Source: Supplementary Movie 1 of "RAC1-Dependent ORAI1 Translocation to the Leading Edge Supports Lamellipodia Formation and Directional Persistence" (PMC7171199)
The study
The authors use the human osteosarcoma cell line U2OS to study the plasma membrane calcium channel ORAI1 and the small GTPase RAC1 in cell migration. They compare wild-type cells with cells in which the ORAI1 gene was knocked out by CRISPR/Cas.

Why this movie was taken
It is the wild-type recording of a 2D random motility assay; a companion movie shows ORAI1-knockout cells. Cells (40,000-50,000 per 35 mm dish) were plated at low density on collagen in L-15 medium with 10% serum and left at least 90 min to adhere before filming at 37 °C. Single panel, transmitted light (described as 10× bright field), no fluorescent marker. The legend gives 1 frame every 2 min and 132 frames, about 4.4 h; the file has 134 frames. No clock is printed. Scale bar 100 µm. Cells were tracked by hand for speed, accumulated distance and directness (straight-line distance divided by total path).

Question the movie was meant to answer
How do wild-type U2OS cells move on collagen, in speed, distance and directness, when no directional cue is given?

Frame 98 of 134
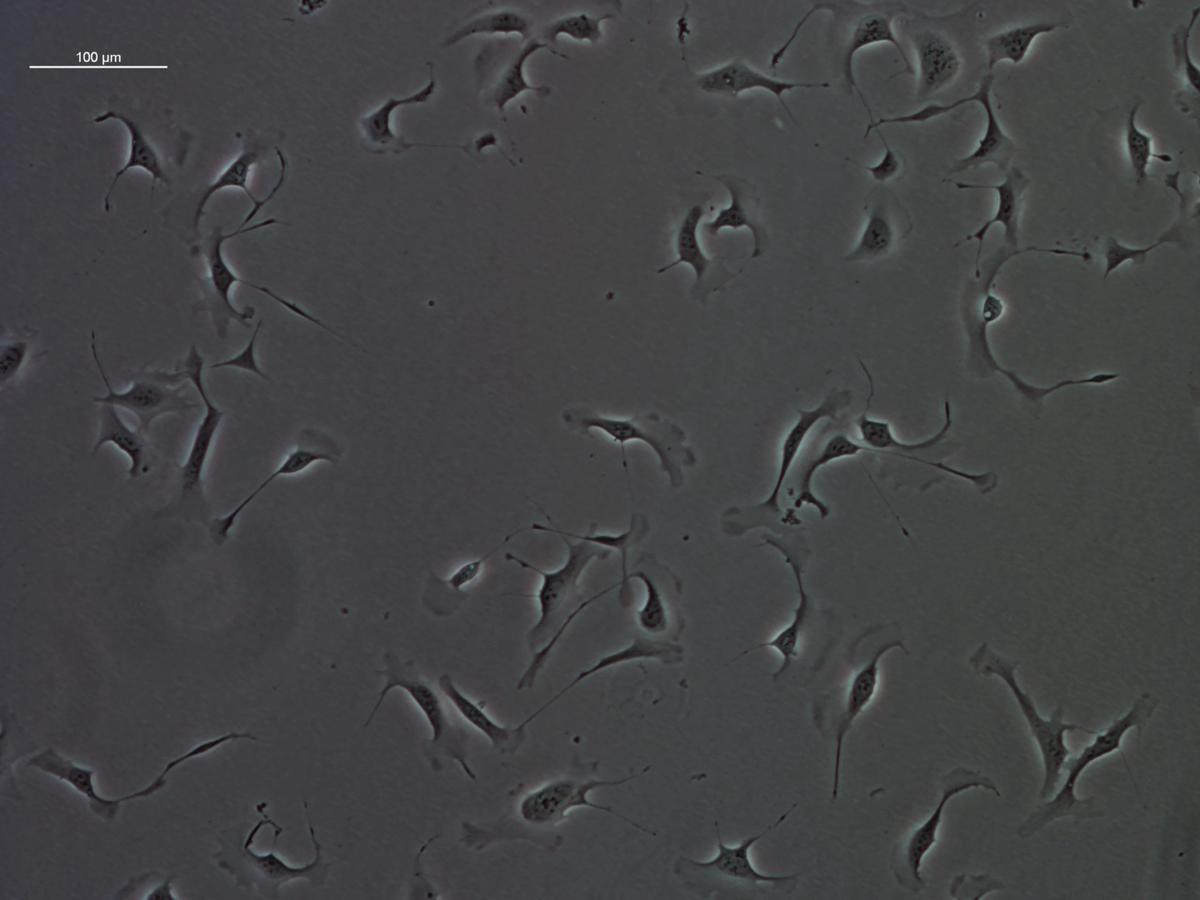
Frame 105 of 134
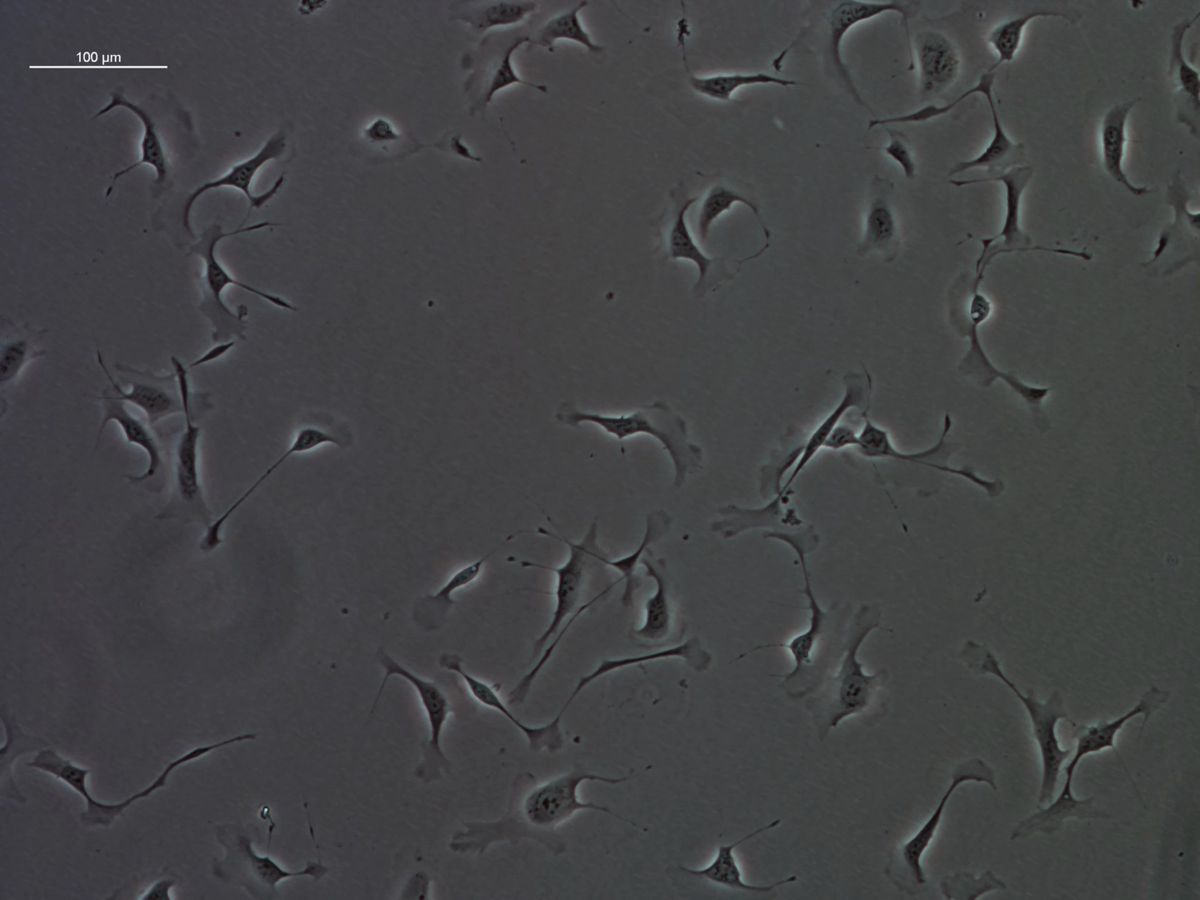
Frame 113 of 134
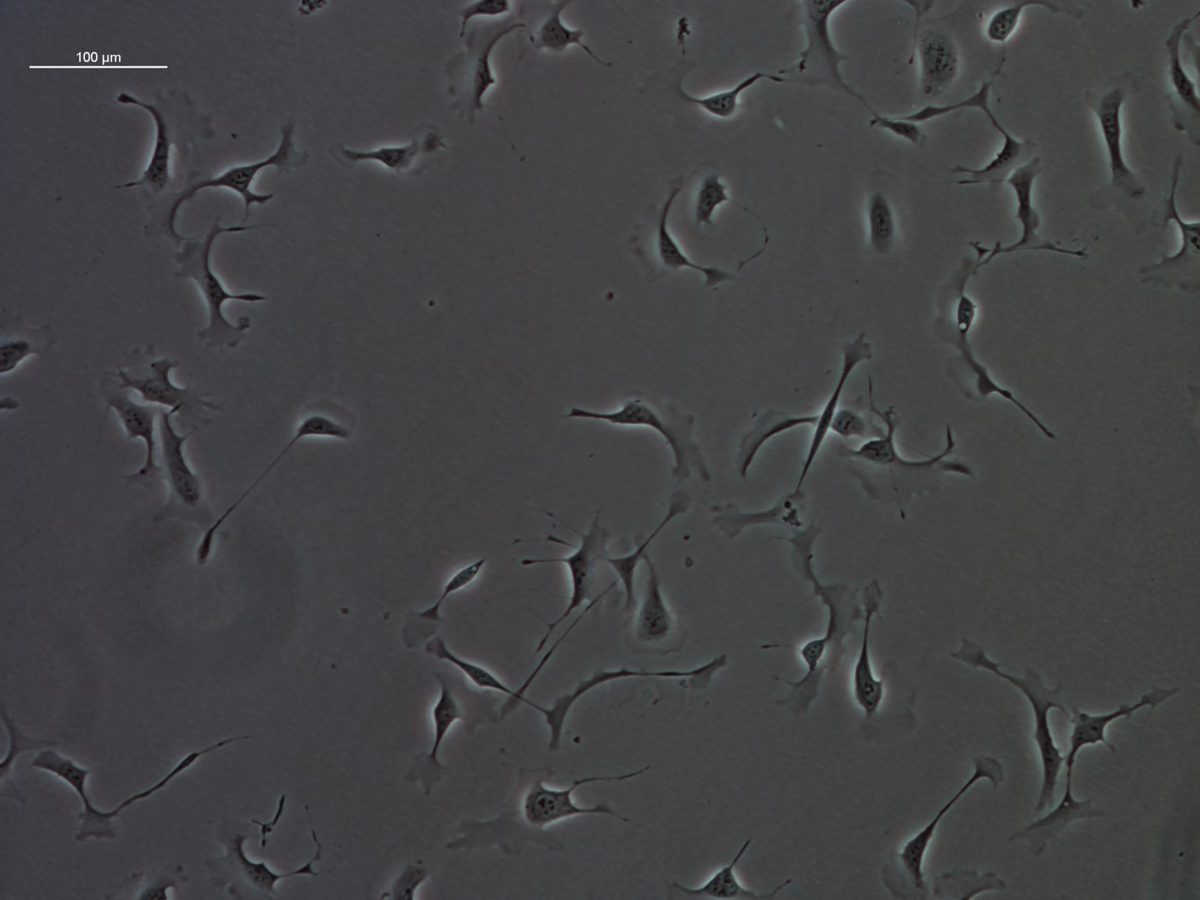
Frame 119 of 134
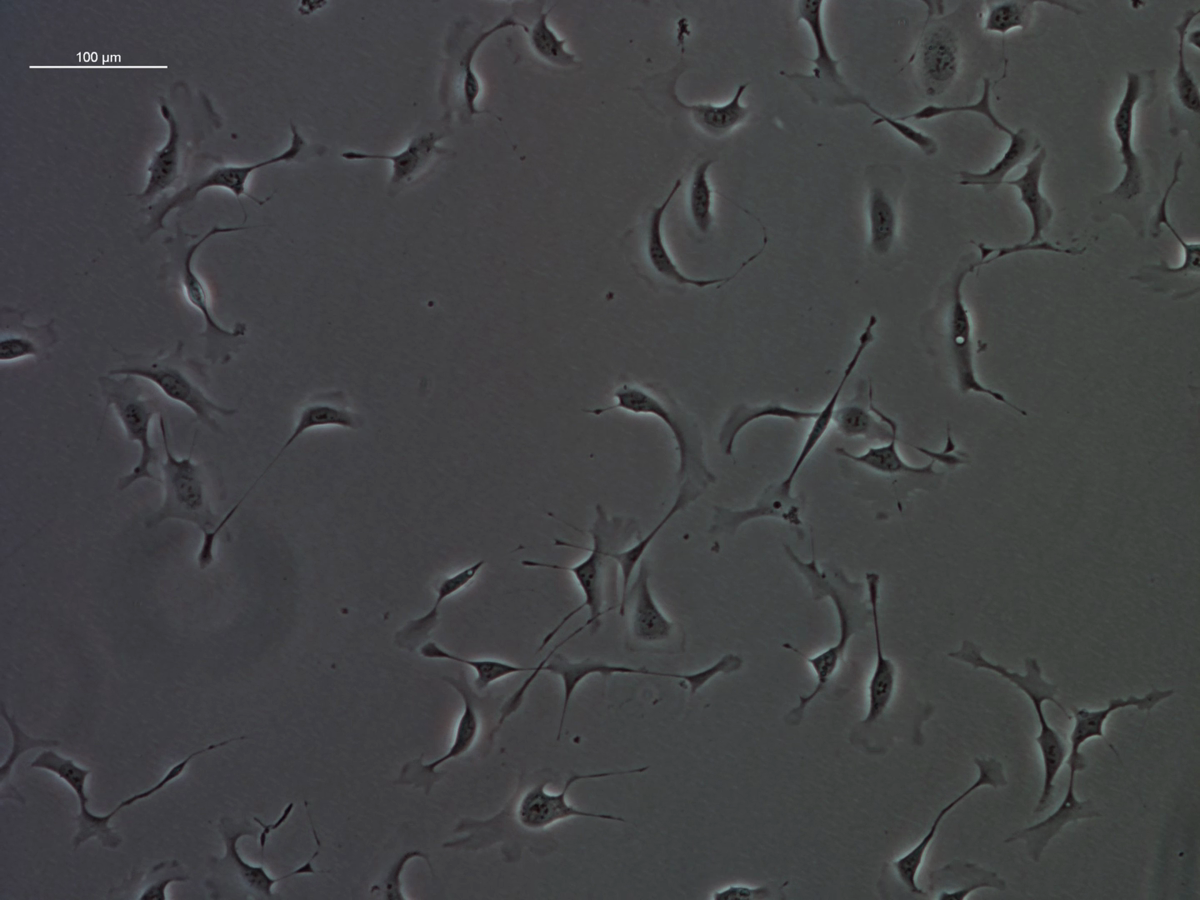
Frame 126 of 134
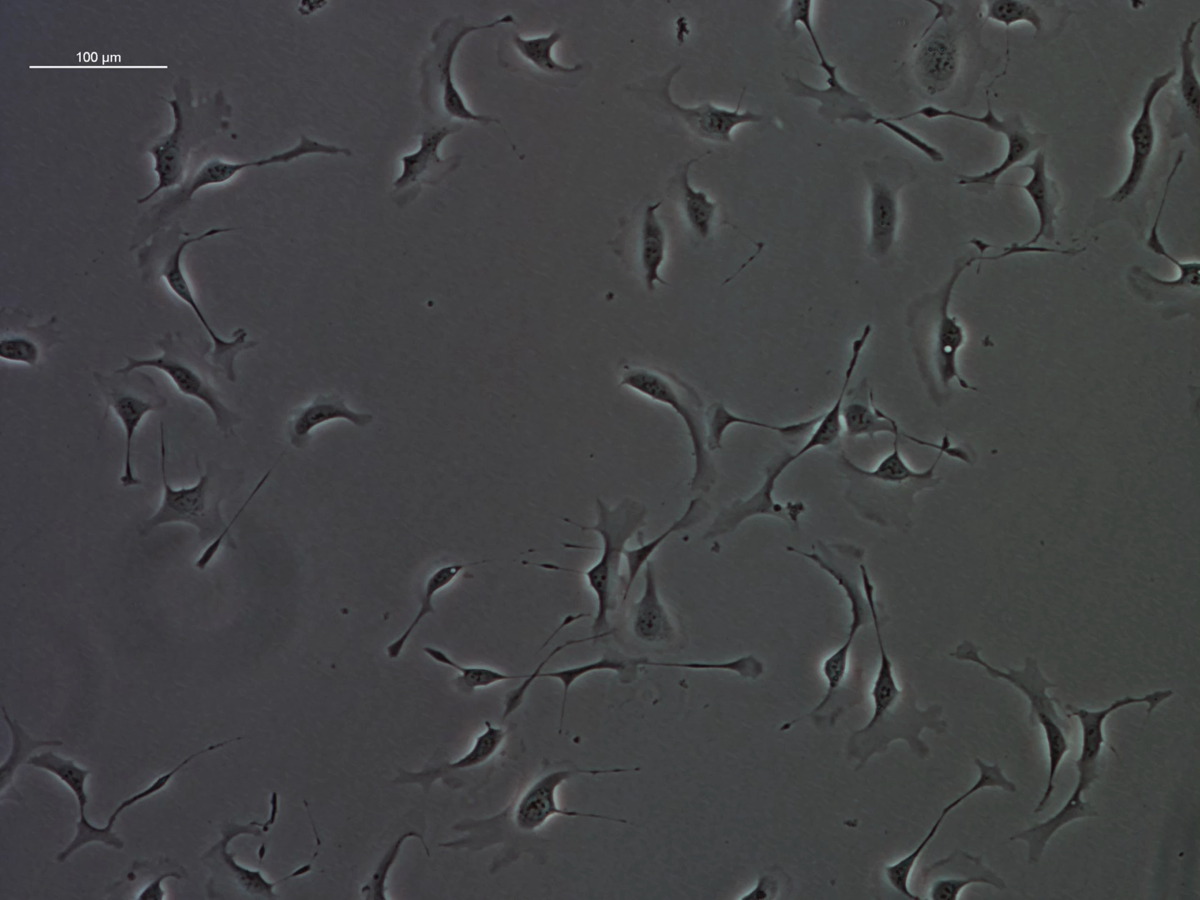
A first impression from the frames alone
A process end without a visible nucleus travels while its nucleated body stays or moves the other way. Seen: after turning its axis, the small piece extends toward the upper right, touches a crescent's arm, then becomes a short spindle that shifts several tens of µm toward the right-hand cluster by the end. Its former nucleated body stays nearly in place and then moves left. Note 13 described the turn; this later travel was not described. By eye its pace is at least similar to the median nuclear speed. Inference: the end is an independent motile unit, or is being pulled through its contact with the crescent. A visible nucleus is not required either way.

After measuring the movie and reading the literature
A nucleus-free-looking piece of cell crawls away
In a film of crawling bone-cancer cells, one cell's far end, in which no nucleus can be seen, grows its own leading edge, loses its visible thread to the cell body and moves about 39 µm further, most of it in one quick jump, while the body goes the other way.

What cannot be tested comes first. Nothing in this movie labels nuclei, membrane or force, so 'nucleus-free', 'fully detached' and 'self-driven' remain inferences, and they rest on one piece in one movie.

What is seen is clear. Cell A, marked by a bright granule, throws out an arm whose forked end spreads small lamellae while the nucleated body crawls the other way. The arm thins to a beaded thread. Measured along its best path, the thread is clearly darker than empty background until frame 110, marginal at 114, not detected at 118, and borderline at 122, where its weakest quarter is at background.

The end piece, P1, moves 54 µm net between frames 98 and 134 at 1.08 µm/min. Twenty-two nucleated bodies tracked the same way have a median of about 0.75; two are faster and one equal. Cell A moves off to the left. Debris is still and no frames repeat. The first reader's observation is confirmed. The mean flatters P1, however: from frame 107 to 128 it is slower than the median cell, and 30 of the 39 µm it covers after the thread fades come in one burst.

What drives it? The process extends before it meets the crescent's arm, so that contact does not start the extension. During the contact the body is nearly still, and the jump comes after contact has gone, when P1's lower spike lets go. The body shortens toward a tip that stays put, then a new lamella opens. That is the ordinary cycle of protrusion, adhesion and rear release. Against this, the right-hand cell retracts at the same moment as the burst, and neighbour B moves in the same direction throughout. I favour self-driven movement at about 60%; 'independent motile unit' is partly supported, and towing by the crescent is unlikely.

Of five such ends inspected by eye in this movie, one (P1) moved off, one returned to its own cell, one vanished into a cluster, one stayed in place and one travelled while still on a thread. In two regions of the only comparable movie opened, a tethered end was simply taken back.

The paper measures whole-cell motility; the passages searched and Figs 1 and 7 do not mention such pieces, while the supplementary figure pages were not viewed. Crawling without a nucleus and tearing of cells by opposing leading edges are established. This is a new example of a known kind, in untreated osteosarcoma cells, and of modest interest.

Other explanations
Towed by the right-hand cell's retracting process: about 15%. For: retraction and burst coincide at frames 129-131 and the lamellae touch. Against: by eye P1's tip does not move with it; it cannot explain the 25 µm of frames 98-107.
Carried or pushed by B: about 9%. For: same direction; B moves 17 µm while P1 moves 25 in frames 98-107, and 15 against 10 in 107-119; P1's tail crosses B. Against: in the burst P1 moves 2.7 µm/min and B 0.6.
Towed by the crescent's arm (the first reader's alternative): about 7%. Against: the body is almost still during contact and jumps after it.
Wrong identity or a hidden nucleus: about 4%. P1 was followed from frame 62 as an arm of cell A, which keeps its own nucleus.
Other: about 5%.
Elastic recoil at rear release probably sets the speed of the last burst and is part of the favoured account; it does not explain the earlier extension or the later lamella.
A thread too thin to see would make P1 a process end moving against its own body, not a free fragment; this is compatible with every motion measurement.

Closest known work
Nearest opened: PMC7500557. It enucleates REF52 and HT1080 cells and cites Graham 2018 and Goldman 1973 (not opened) for the nucleus being dispensable for 2D migration. Same: flat-surface movement without a nucleus. Differs: artificial enucleation, and the paper itself measures stiffness.
PMC2645504 (opened): a model paper describing cytofission, where opposing leading edges tear a cell into pieces, and citing Verkhovsky's crawling keratocyte fragments. Same class; Dictyostelium and fish.
PMC13419584 (opened in part): nucleus-free neutrophils in lung, faster and more persistent than nucleated ones; different cell and origin.
PMC4552846 (listing only): anucleate pieces of Dictyostelium cut by microneedle, and of leukocytes, bleb.
From memory, not opened: Yount 2007 (motile microplasts of glioma cells) and Headley 2016 (tumour cytoplasts in lung); probably nearer, not returned by checks.
Left as new: only the setting, one apparently spontaneous case in untreated U2OS on collagen.

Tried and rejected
Whole-field phase correlation for drift gave inconsistent shifts and was replaced by debris. The column-minimum thread measure could not tell thread from background even at frame 100, when the thread is visible, so it counts neither way; the path measure with empty controls replaced it and does detect the visible thread. One script failed at the image border. Towing by the crescent was rejected on timing; towing by the right-hand cell was not rejected. The remnant of cell C shows that not every remnant travels (by eye). A rod crosses the fork where P1 forms at frame 62; a check shows it to be an older process of cell A. Not run: a census of all process ends, and a comparison with ORAI1-knockout cells.

